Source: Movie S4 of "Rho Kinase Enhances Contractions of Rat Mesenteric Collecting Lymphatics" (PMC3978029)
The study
The authors isolate collecting lymphatic vessels from the mesentery of male Sprague-Dawley rats, mount them on glass pipettes at 2 cm H2O luminal pressure in a 37°C bath, and test what Rho kinase (ROCK) does in their contractions, tone and intracellular calcium. Only vessels that contracted spontaneously at baseline were used.

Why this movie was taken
To follow calcium and vessel diameter together just after the ROCK inhibitor H1152 (10 µM) is added to the bath. A separate movie shows baseline. The vessel was loaded from its outer side with the calcium dye fura-2, to target the smooth muscle layer, although some endothelial signal is possible. There is one panel: the 340/380 nm fluorescence ratio in false colour, where a higher ratio means more free calcium. The colour bar runs from 0.703 (magenta/blue, low) to 1.245 (red, high). The printed clock runs from 1.007 to 1.862 min, about 0.5 s per frame; its exact zero point is not stated. No scale bar; 10x objective.

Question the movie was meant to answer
What do calcium and vessel diameter each do over time after H1152 is added, and how do they relate to each other?

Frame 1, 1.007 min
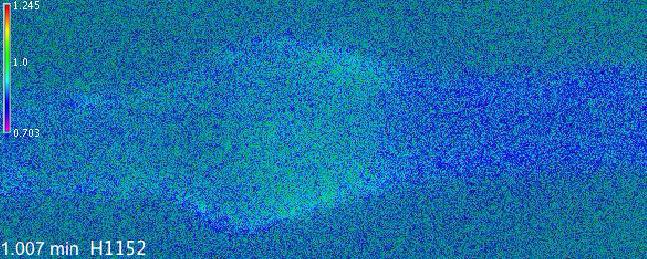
A collecting lymphatic is a chain of small pumps: lymphatic muscle cells wrap an endothelial tube, and one-way valves divide it into segments. In these vessels generally, a pacemaker depolarisation spreads between electrically coupled muscle cells and opens L-type calcium channels, without which spontaneous contractions stop in mouse lymphatics (PMC6952455). The calcium pulse activates myosin light chain kinase through calmodulin, myosin is phosphorylated, and the segment contracts; as calcium falls, myosin light chain phosphatase lets it relax and refill. ROCK restrains that phosphatase, so it sets how much force a given calcium level yields. Blocking it with H1152 tests whether calcium pulses can persist while contraction and tone fail, or whether the calcium signal changes too.

Here the vessel appears to be between calcium pulses. Fura-2 reports a low ratio along the whole length, about 0.86 in the narrower tube and 0.90 in the bulge, with no segment near the top of the scale. The wall bulges widely, probably a valve sinus, though no leaflets are resolved, and narrows on either side. The higher ratio in the bulge could reflect regional calcium or uneven dye and background. The inhibitor is already present, so this is not an untreated baseline, and one frame cannot separate diastolic filling from drug-induced loss of tone.

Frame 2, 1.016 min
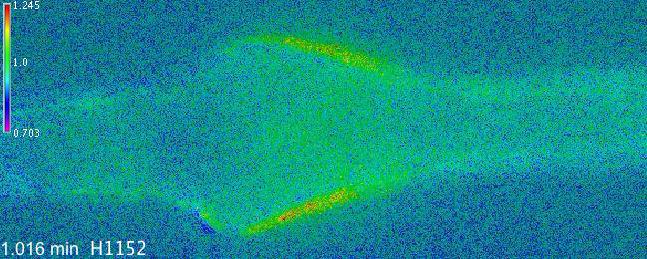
The muscle layer fires a calcium pulse despite the ROCK inhibitor. Within about half a second, the fura-2 ratio in the narrow tube climbs from roughly 0.86 to 0.93, and the bulge rises from 0.90 to about 0.95. This supports reading the previous frame as the interval between pulses. Because the whole visible length rises within one frame, a conducted action potential opening L-type channels is probable, since diffusing calcium would be too slow; its origin and direction are not resolved. Nearly synchronous whole-cell calcium flashes are the rule in mouse lymphatic muscle too (PMC12425481).

The highest ratios, about 1.1 to 1.2, line both walls on one shoulder of the bulge, where the muscle is seen edge-on. Wall movement between the 340 and 380 nm exposures could exaggerate these edges, and the low patch on the opposite shoulder fits that, but it cannot explain the rise across the tube's interior.

The bulge and tube keep nearly the same width. Contraction normally lags calcium, so this could be early systole or force weakened by H1152.

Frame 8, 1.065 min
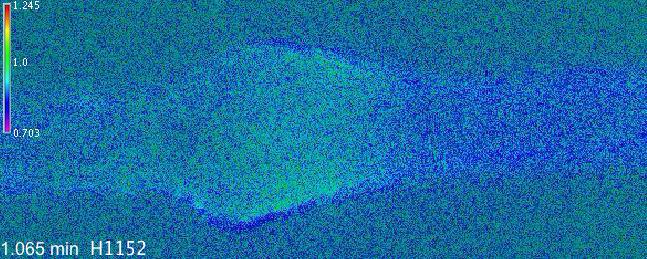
The segment completes a contraction: ROCK blockade has not yet uncoupled calcium from force. Calcium falls first, with more than half of the fura-2 rise gone by about 1.032 min, while the bulge keeps narrowing to its tightest near 1.032 min, roughly 1 s after the pulse appeared and about 30% below its starting width. It is almost fully reopened by 1.065 min. This lag fits myosin staying phosphorylated and crossbridges still cycling after calcium has dropped; phosphatase then probably prevails and luminal pressure re-stretches the wall. Narrowing is clear at the bulge but slight in the tube, whose ratio returns to about 0.87 while the bulge stays near 0.90.

The bulge's edges read high as the wall moves in and low as it moves out, so the 1.1-1.2 rims I noted earlier were largely motion error, and the muscle was already in early systole then. In the untreated recording of what looks like the same vessel, the bulge narrows by about a third on each beat, so this stroke shows little sign of weakening.

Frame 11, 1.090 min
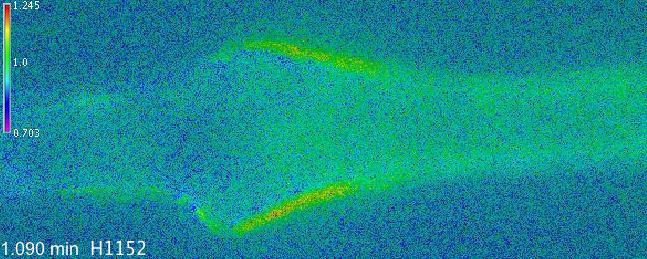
The lymphatic muscle finishes relaxing, then fires a second calcium pulse, so H1152 has stopped neither the pacemaker nor calcium entry. At 1.074 min the bulge is refilled and the tube still reads about 0.86. At 1.082 min the fura-2 ratio rises to about 0.94 in the bulge but only about 0.89-0.90 in the tube, highest beside the bulge, and by 1.090 min the tube has caught up at 0.94. The pulse could therefore be conducted from the bulge into the tube, but the bulge began higher and two frames cannot prove direction.

Calcium again leads force: at 1.082 min the bulge is still wide and its edges lack the high rims seen at 1.090 min, where the wall is probably just starting inward. Those rims at 1.1-1.2 are mostly motion error; the rise across the tube is not.

The pulses are about 4 s apart, near 15 per minute and within the untreated vessel's 4-5 s range. How strongly this beat shortens the muscle remains to be seen.

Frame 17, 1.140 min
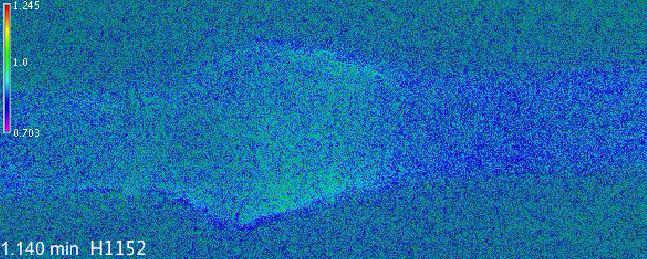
The segment completes a second contraction, so ROCK blockade still leaves calcium driving force. At 1.099 min the fura-2 ratio is already falling along the vessel while the bulge keeps narrowing, reaching its tightest near 1.107 min, about 1.5 s after this pulse began. By then most of the tube's calcium rise is gone. The bulge narrows by about 30% and is back near its starting width by 1.140 min, so the answer to the last note's question is a clear stroke, close to the third seen on untreated beats. The tube shortens much less.

Calcium decay is probably pumping back into the sarcoplasmic reticulum and out of the cell after L-type channels close; relaxation then follows as phosphatase strips myosin.

The rims flip from high to low as the wall reverses, which confirms motion error there. The bulge returns to about 0.89 while the tube drops to about 0.86; slower calcium clearance is possible, but changing geometry or uneven dye could also do this.

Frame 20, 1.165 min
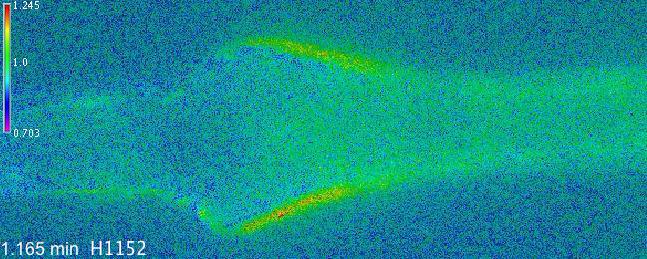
The lymphatic muscle rests briefly, then fires a third calcium pulse, so pacemaking survives ROCK blockade with a nearly steady rhythm. Pulses remain about 4-4.5 s apart, roughly 13-15 per minute. At 1.148 min the fura-2 ratio is low along the vessel, about 0.86 in the tube and just under 0.90 in the bulge. It is unchanged from 1.140 min, so the vessel had already reached its brief resting level.

The bulge rises first at 1.157 min, to about 0.91, while most of the tube stays near 0.86; by 1.165 min the tube has reached about 0.94. This repeats the previous beat's order and strengthens the case for excitation conducted from the bulge side into the tube. A pacemaker in or near the bulge is possible, but earlier firing elsewhere cannot be excluded. The narrow segment on the bulge's other side rises less.

The bulge is still wide, so calcium again precedes shortening; its high rims probably mark the wall just starting inward.

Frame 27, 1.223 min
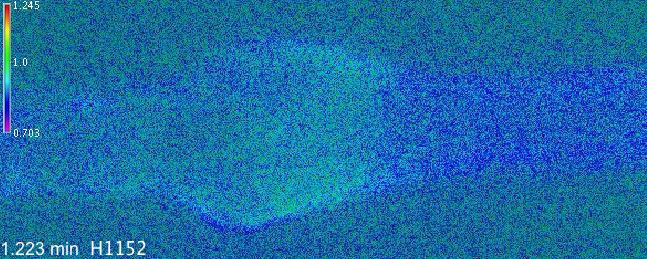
The lymphatic muscle completes a third contraction and relaxes, so calcium-triggered force is still working under ROCK blockade. The fura-2 ratio in the tube is already falling at 1.173 min while the bulge narrows. Most of the rise is gone by 1.182-1.190 min, as the bulge passes its tightest point near 1.182 min, roughly 1.5 s after the pulse began.

The bulge again narrows by about 30% and reopens nearly to its starting width by 1.223 min, so neither stroke failure nor passive widening is evident over these three beats. Refilling takes about 2 s, longer than the shortening. Myosin dephosphorylation and crossbridge detachment probably set that pace, since calcium is already low.

At 1.223 min the tube rests near 0.86 and the bulge near 0.90, with a fairly abrupt step where they join. The step stays nearly fixed through reopening, which argues against wall motion as its cause. Valve-region endothelium or uneven dye could contribute. No fourth pulse has appeared, though one is nearly due.

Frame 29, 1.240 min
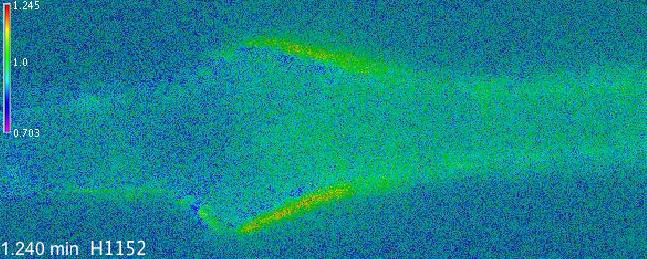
The lymphatic muscle fires its fourth calcium pulse, about 4.4 s after the third, so ROCK blockade is still not slowing the pacemaker over these beats. At 1.231 min the fura-2 ratio has risen to about 0.93 in the tube-side half of the bulge and to 0.88-0.90 in the adjoining tube, while the far tube remains near 0.87. By 1.240 min the whole visible tube is close to 0.94. This graded front, in the same order as the last two beats, is the best evidence yet for excitation conducted from the bulge along the tube, probably through gap junctions; in mouse lymphatics connexin 45 is the main one coupling muscle cells (PMC7600536). The segment on the bulge's other side rises weakly.

The resting step between bulge and tube almost disappears at the peak, because the tube swings more. Sparser muscle or non-pulsing endothelium in the bulge could explain its smaller swing, but dye differences remain possible.

The bulge is still almost fully wide, so calcium again precedes shortening; its high rims suggest inward movement is just beginning.

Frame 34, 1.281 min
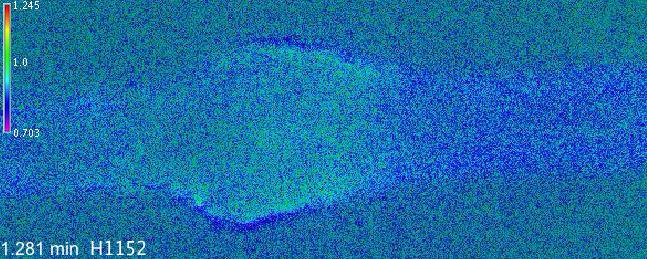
The segment completes a fourth contraction, but this one is cut short, the first hint that ROCK blockade is weakening force. The fura-2 ratio in the tube drops from about 0.94 to 0.91 at 1.248 min and 0.89 at 1.256 min, while the bulge keeps narrowing. Up to 1.248 min the bulge follows the same course as in the third beat, yet it stops about a quarter below its resting width near 1.256 min, where the third beat went on to nearly a third. It is reopening by 1.265 min and has refilled by 1.281 min, about half a second sooner than in the third beat. The calcium peak matches the earlier ones, so the shortfall is probably less myosin phosphorylation per pulse, as freed phosphatase would cause; one beat could still be chance variation.

The rims read high during narrowing, neutral at the turning point and low during reopening, as motion error predicts.

The bulge interior holds near 0.91 at 1.265-1.273 min and eases to 0.90 by 1.281 min, again trailing the tube. Slower calcium removal there is plausible, perhaps with an endothelial contribution, but this ratio cannot separate cell types.

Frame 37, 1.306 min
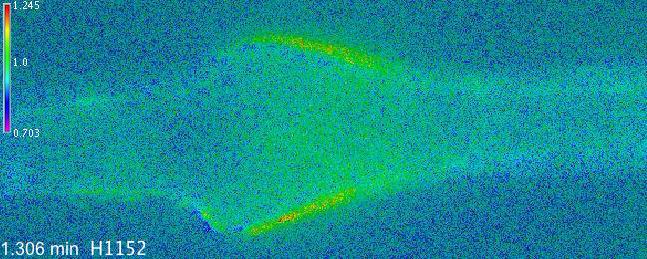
The lymphatic muscle finishes refilling, rests, then fires a fifth calcium pulse, so ROCK blockade has still not stopped pacemaking. Pulse onsets remain roughly 4-4.5 s apart. By 1.298 min the bulge has widened slightly beyond its 1.281 min size and its fura-2 ratio is steady at just under 0.90, while the tube stays near 0.86. The ratio shows no slow climb before firing, so any pacemaker depolarisation causes too little bulk calcium entry to detect here, or is confined to a few cells.

By 1.306 min the bulge reads about 0.95 and the tube about 0.92, highest beside the bulge; the segment on the bulge's other side again rises less. Unlike the last three beats, both regions rise within one frame. The gradient fits conduction from the bulge but does not independently show it; pulse onset probably just fell differently between exposures.

The bulge remains wide while its rims read high, suggesting that shortening is just beginning.

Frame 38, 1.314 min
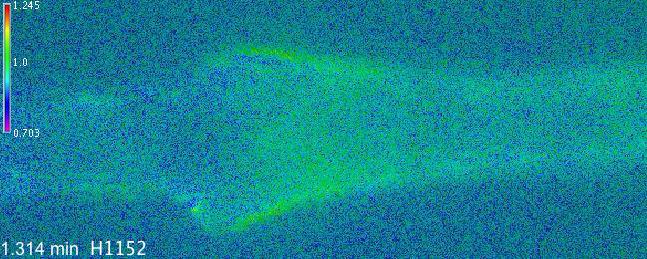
The lymphatic muscle is now in mid-systole of the fifth beat, so the calcium pulse is again being turned into shortening, but more slowly than before. Between 1.306 and 1.314 min the bulge narrows by roughly 10-15%, against 14-20% at the matching moment of the first beat. It tapers most on its tube-side shoulder, and the whole bulge also slides slightly away from the tube. That slide probably reflects axial pull or uneven shortening along the vessel, so part of the shoulder's apparent narrowing may be displacement.

Calcium has already passed its peak in the bulge: the fura-2 ratio eases from about 0.95 to 0.93, while the tube holds near 0.92. Earlier decline in the bulge fits its earlier firing on previous beats, though movement of tissue through the field could contribute. The tube's calcium is close to that of the first beat, so the slower shortening points to less force per calcium signal, as expected if phosphatase has been freed from ROCK. The rims stay high but weaker, which suggests the wall is still moving inward, more slowly. The full stroke cannot be judged yet.

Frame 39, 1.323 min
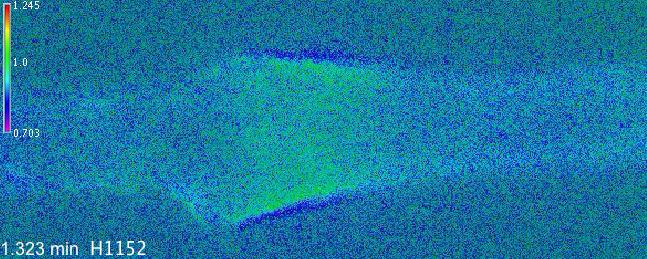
The lymphatic muscle turns from shortening to relaxation early in the fifth beat, so this stroke is much weaker than the earlier ones. The bulge is no narrower than at 1.314 min, only about 10-15% below rest, and its rims have flipped from high to low, so the wall is already moving outward. In the first beat, at the same delay from a similar calcium pulse, the bulge was still closing and reached about 30%. A deeper narrowing missed between two frames half a second apart would need far faster wall movement than any beat has shown. Calcium still triggers a contraction, but ROCK blockade has probably left too little phosphorylated myosin to sustain it.

The calcium pulse itself has largely ended on its usual schedule. The tube's fura-2 ratio falls from about 0.92 to 0.89 in half a second, and the segment on the bulge's other side also declines. Reuptake into the sarcoplasmic reticulum and extrusion probably outpace calcium entry as L-type channels close.

The bulge interior stays near 0.92 while the tube drops, restoring the step between them. The persistently higher ratio could reflect slower clearance, an endothelial contribution or uneven dye.

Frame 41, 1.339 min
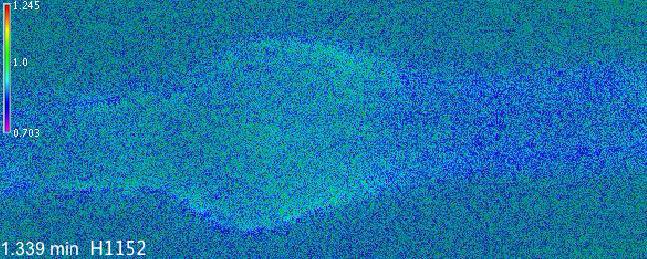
The lymphatic muscle relaxes and the bulge refills quickly, ending a curtailed cycle. The bulge regains nearly 15% of its width, most of it in the first half second; its low rims then fade as the outward movement slows. It is back at resting width about 1.5 s after the pulse began, against 3-3.5 s in the first three beats. The tube-side shoulder rounds out again, which fits release of the uneven or axial pull seen during systole. Faster dephosphorylation would both shorten the stroke and speed its release, and that is what phosphatase freed from ROCK should do. Luminal pressure then re-stretches the wall until passive stiffness slows it.

Calcium returns toward rest first in the tube, where the fura-2 ratio is down to about 0.87. The bulge falls from about 0.92 to 0.90 over this second. Slower clearance there is plausible, but changing geometry could contribute because the fall accompanies re-expansion. The small remaining step matches earlier rests, and resting calcium shows no upward drift across the five beats. The tube is already slightly wider than before the beat, too little to call a change.

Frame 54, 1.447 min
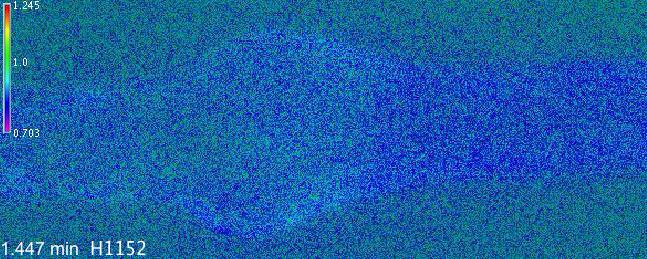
The lymphatic muscle misses its expected sixth calcium pulse, the first break in the rhythm, and the vessel loses tone. Earlier pulses began 4-4.5 s apart, but about 8.5 s have now passed since the fifth, with no further fura-2 rise or contraction. H1152 may be reducing pacemaker depolarisation or L-type calcium entry; in rat mesenteric lymphatics another ROCK inhibitor, Y-27632, lowers both frequency and amplitude (PMC8584239). One pause could still be spontaneous.

The bulge finishes refilling within a second or two, only 2-3% wider, then holds. The tube does not plateau with it: it widens steadily until about 1.42 min, then holds about 10% wider than just before the fifth beat and about 15% wider than at the first rests. The bulge settled much sooner, so simple refilling is an unlikely full explanation. Tonic force in the tube's muscle is probably failing as phosphatase strips myosin, though the lack of beats may contribute.

Calcium drifts down slightly after the bulge settles, from about 0.90 to 0.875 in the bulge, while the tube stays near 0.86. The tube therefore dilates without a matching fall in its own calcium, which fits calcium desensitisation. The missing contraction accompanies a missing calcium pulse, so it is not itself evidence of uncoupling.

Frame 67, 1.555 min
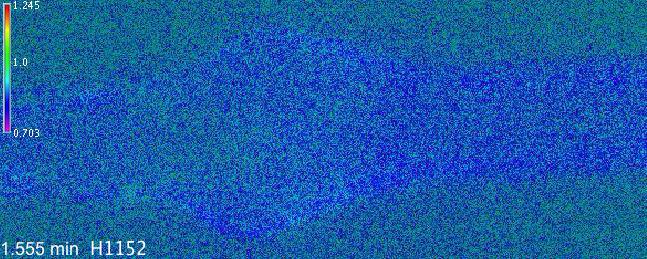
The lymphatic muscle stays silent: about 15 s have passed since the fifth calcium pulse began, long enough at the earlier rhythm for three beats, yet neither a fura-2 rise nor a contraction appears. This makes the chance skipped beat I considered at 1.447 min less likely. H1152 is probably suppressing the calcium signal upstream of myosin, through weaker pacemaker depolarisation, hyperpolarised muscle or fewer L-type channel openings. The ratio cannot distinguish these, and handling or spontaneous arrest is not excluded.

Resting calcium drifts down slightly in the bulge's tube-side half, from about 0.875 to 0.865, close to the tube's 0.86, so their step has nearly faded. Most of that step was therefore slowly clearing signal rather than fixed dye unevenness. Brief whole-field flickers include the background and are not calcium events.

The bulge and tube keep nearly constant widths, so the tube holds the dilation it gained earlier in the silence without adding clearly to it. The wall is probably now close to its passive diameter at this luminal pressure. Without a calcium pulse, coupling to force cannot be tested here.

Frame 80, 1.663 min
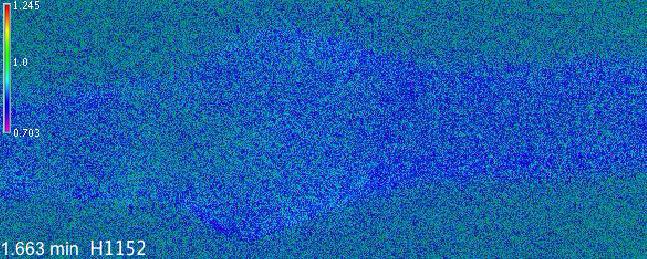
The lymphatic muscle fires a sixth calcium pulse, but no contraction follows: after the weakened fifth stroke, force now fails to appear at all. At 1.563 min, about 15.5 s after the fifth pulse, the fura-2 ratio jumps to about 0.91 in the tube-side half of the bulge and 0.89-0.90 along the tube, nearly together, and it peaks about half a second later. It has largely fallen by 1.588 min and is near rest by 1.605 min. Over those 2 s, when the first three beats narrowed the bulge by about 30%, its width stays within a few percent. The rims show no strong high-then-low flip, which also argues against much wall movement.

With ROCK blocked, phosphatase probably keeps myosin phosphorylation too low for visible shortening. The tube's rise is only about half its early size, so a weaker calcium trigger may contribute, though the true peak could fall between exposures.

The long silence was therefore slowed or irregular firing, not arrest. No further pulse appears by 1.663 min, and the tube holds its widened diameter without further change.

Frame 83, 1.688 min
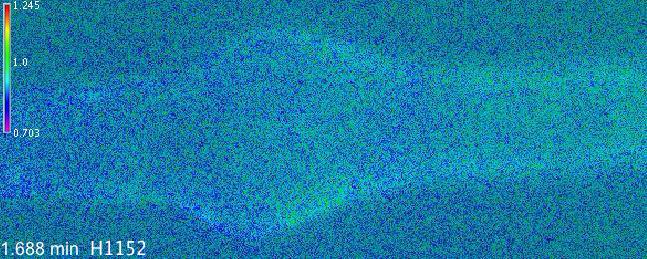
The lymphatic muscle fires a seventh calcium pulse about 7.5 s after the sixth, so under ROCK blockade the pacemaker remains slower than its early 4-4.5 s rhythm but has recovered from the 15.5 s silence. The fura-2 ratio stays at rest through 1.680 min, near 0.86 in the tube and slightly higher in the bulge, with no gradual climb. By 1.688 min the tube reaches about 0.91 and the bulge about 0.90, while the segment on the bulge's other side again rises least.

The tube's rise looks at least as large as in the sixth pulse, so calcium entry is not simply fading beat by beat. This time the ratio is highest in the far tube and lower beside the bulge. Excitation may have started on that side, suggesting a shifting pacemaker, but one frame cannot show direction.

The bulge remains at resting width, with only one shoulder rim modestly raised. Shortening normally lags calcium, so this beat cannot yet confirm the uncoupling suggested at 1.663 min.

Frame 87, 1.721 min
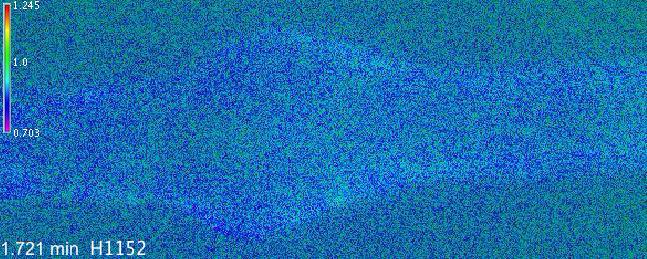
The lymphatic muscle completes its seventh calcium pulse without visible shortening, which strengthens the case that ROCK blockade has uncoupled calcium from force. The fura-2 ratio reaches about 0.925 in the tube-side half of the bulge at 1.696 min and about 0.92 in the tube by 1.704 min. The tube's rise is about two thirds of its largest early size, but close to that of the fifth pulse, which still drove a partial stroke. By 1.721 min both are down to 0.88-0.89. Over these 2 s the bulge holds its width within a few percent, where the first three beats narrowed it by about 30%, and its rims never flip to low.

A weak trigger, which I considered for the sixth pulse, may contribute but is an unlikely full explanation, because a similar rise still moved the wall in the fifth beat. Phosphatase freed from ROCK probably keeps myosin phosphorylation too low for visible shortening, though a tiny or isometric force is not excluded.

The tube begins rising before the bulge peaks, yet it peaks at the same time or slightly later and outlasts it. This fits less synchronous firing, perhaps from two sites, more than one simple wave from the far tube.

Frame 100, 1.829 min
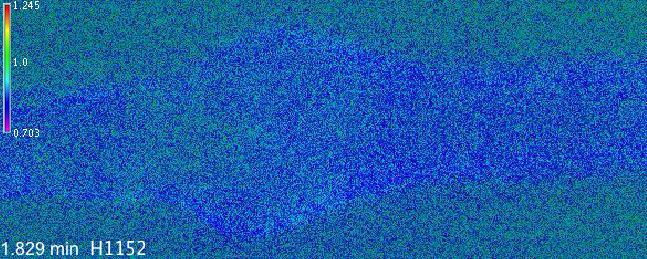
The lymphatic muscle clears the seventh calcium pulse and falls silent again, with no eighth pulse about 8.5 s after the seventh began. That is about twice the early 4-4.5 s interval and already longer than the last one, so firing under H1152 remains slow and irregular. The fura-2 ratio falls across the tube to about 0.87 by 1.738 min and settles near 0.86, including the far tube, which was the last part to decline.

The tube-side half of the bulge settles at about 0.865, within 0.01 of the tube, just as in the long silence. The larger step between beats early on therefore came mostly from calcium signal that had no time to clear, although a small steady endothelial or dye contribution may remain.

The bulge keeps its width, so no delayed contraction follows the pulse, which supports uncoupling. The tube still holds roughly 15% wider than in its first rests and does not re-narrow after the calcium pulses, so the dilation looks like a lasting loss of tone within this record. Phosphatase acting unopposed by ROCK would produce it at an unchanged resting tube ratio of about 0.86.

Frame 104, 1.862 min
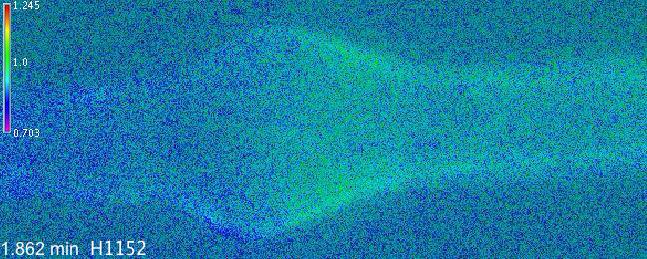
The lymphatic muscle fires an eighth calcium pulse about 10.5 s after the seventh, so H1152 has slowed pacemaking without abolishing it. The last three intervals are roughly 15.5, 7.5 and 10.5 s, against 4-4.5 s early on. The fura-2 ratio stays at rest through 1.854 min with no gradual climb. It then jumps within half a second to about 0.92 in the tube-side half of the bulge and 0.91 along the tube, while the segment on the bulge's other side rises much less. The slightly higher bulge resembles the fifth pulse, so a pacemaker near the bulge is again plausible, unlike the seventh pulse.

The bulge keeps its resting width, but shortening would lag and the record ends here, so this beat cannot test coupling. Overall, three early pulses drove full strokes, the fourth a slightly shorter one and the fifth a brief partial one, whereas pulses six and seven, with somewhat smaller calcium rises in the tube, produced no visible stroke. Weakened force per calcium signal, probably through disinhibited phosphatase, fits best; the slower firing suggests a separate effect on excitation. The tube's roughly 15% widening shows that tone fell as well.

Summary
In a collecting lymphatic, electrically coupled muscle cells fire calcium pulses that phosphorylate myosin and squeeze each segment. ROCK normally restrains myosin phosphatase, so blocking it should weaken the force each pulse yields.

Under H1152, five pulses began near 1.016, 1.082, 1.157, 1.231 and 1.306 min, 4-4.5 s apart. Each raised the fura-2 ratio in the tube from about 0.86 to 0.92-0.94. The bulge, probably a valve sinus, was narrowest 1-1.5 s after onset in the first four. The first three strokes narrowed it by about 30%, the fourth by about a quarter, and the fifth by only 10-15% before it reopened early.

The muscle then stayed silent for about 15.5 s. During the silence the tube dilated, reaching about 15% above its first resting width, and it did not recover. Pulses six (1.563 min) and seven (1.688 min) produced no visible shortening. Pulse eight began at 1.862 min, when the record ended. Late intervals were roughly 15.5, 7.5 and 10.5 s.

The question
The movie largely answers it for this vessel. In the separate untreated recording of what looks like the same vessel, calcium pulses come every 4-5 s, peak at about 0.93-0.94 in the tube and each drive a stroke of about a third. The first three beats here look the same. Then shortening fades over the fourth and fifth beats (1.231-1.339 min), and calcium pulses later occur with no stroke (1.563-1.605 and 1.688-1.721 min). Calcium and diameter therefore become uncoupled, as expected if disinhibited phosphatase keeps myosin phosphorylation too low. Late pulses are also smaller in the tube, about half and two thirds of the largest early rises, so weaker calcium may contribute. Pulse seven is the stronger evidence, because its rise resembles that of pulse five, which still moved the wall.

Tone falls too: the tube widens between about 1.33 and 1.42 min while its resting ratio stays near 0.86; the bulge gains only about 5%. Resting widths differ between the two recordings, so this is judged within the movie. One vessel cannot establish effect size, the time since drug addition is not stated, and wall motion distorts edge ratios.

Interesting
1. Force fails in steps. Strokes shrink and refilling speeds up over beats four and five, then vanish, while calcium pulses continue. Phosphorylation falling below a threshold for shortening against pressure could explain this; confident of the observation, unsure of the cause. Stepped H1152 doses with evoked pacing, isometric force and myosin phosphorylation assays would test it.

2. Pacemaking slows as well, and only after the strokes have weakened. ROCK inhibition with Y-27632 also lowers contraction frequency and amplitude in rat mesenteric lymphatics (PMC8584239), so an off-target effect of H1152 need not be assumed. ROCK may support excitability, or lost wall tension may remove mechanical feedback; the slowing is clear here, its cause is not. Membrane potential recordings, and myosin blockade with ROCK intact, would separate these.

3. Pulses are regionally uneven. Several begin in the tube-side bulge before the tube, the segment across the bulge responds weakly, and pulse seven rises first in the far tube. Lymphatics usually show a single pacemaker site unless damaged or uncoupled (PMC12425481), so a shifting pacemaker or weaker coupling is possible; low confidence at two frames per second. Fast imaging with a muscle-specific calcium indicator and gap junction blockade would test this.

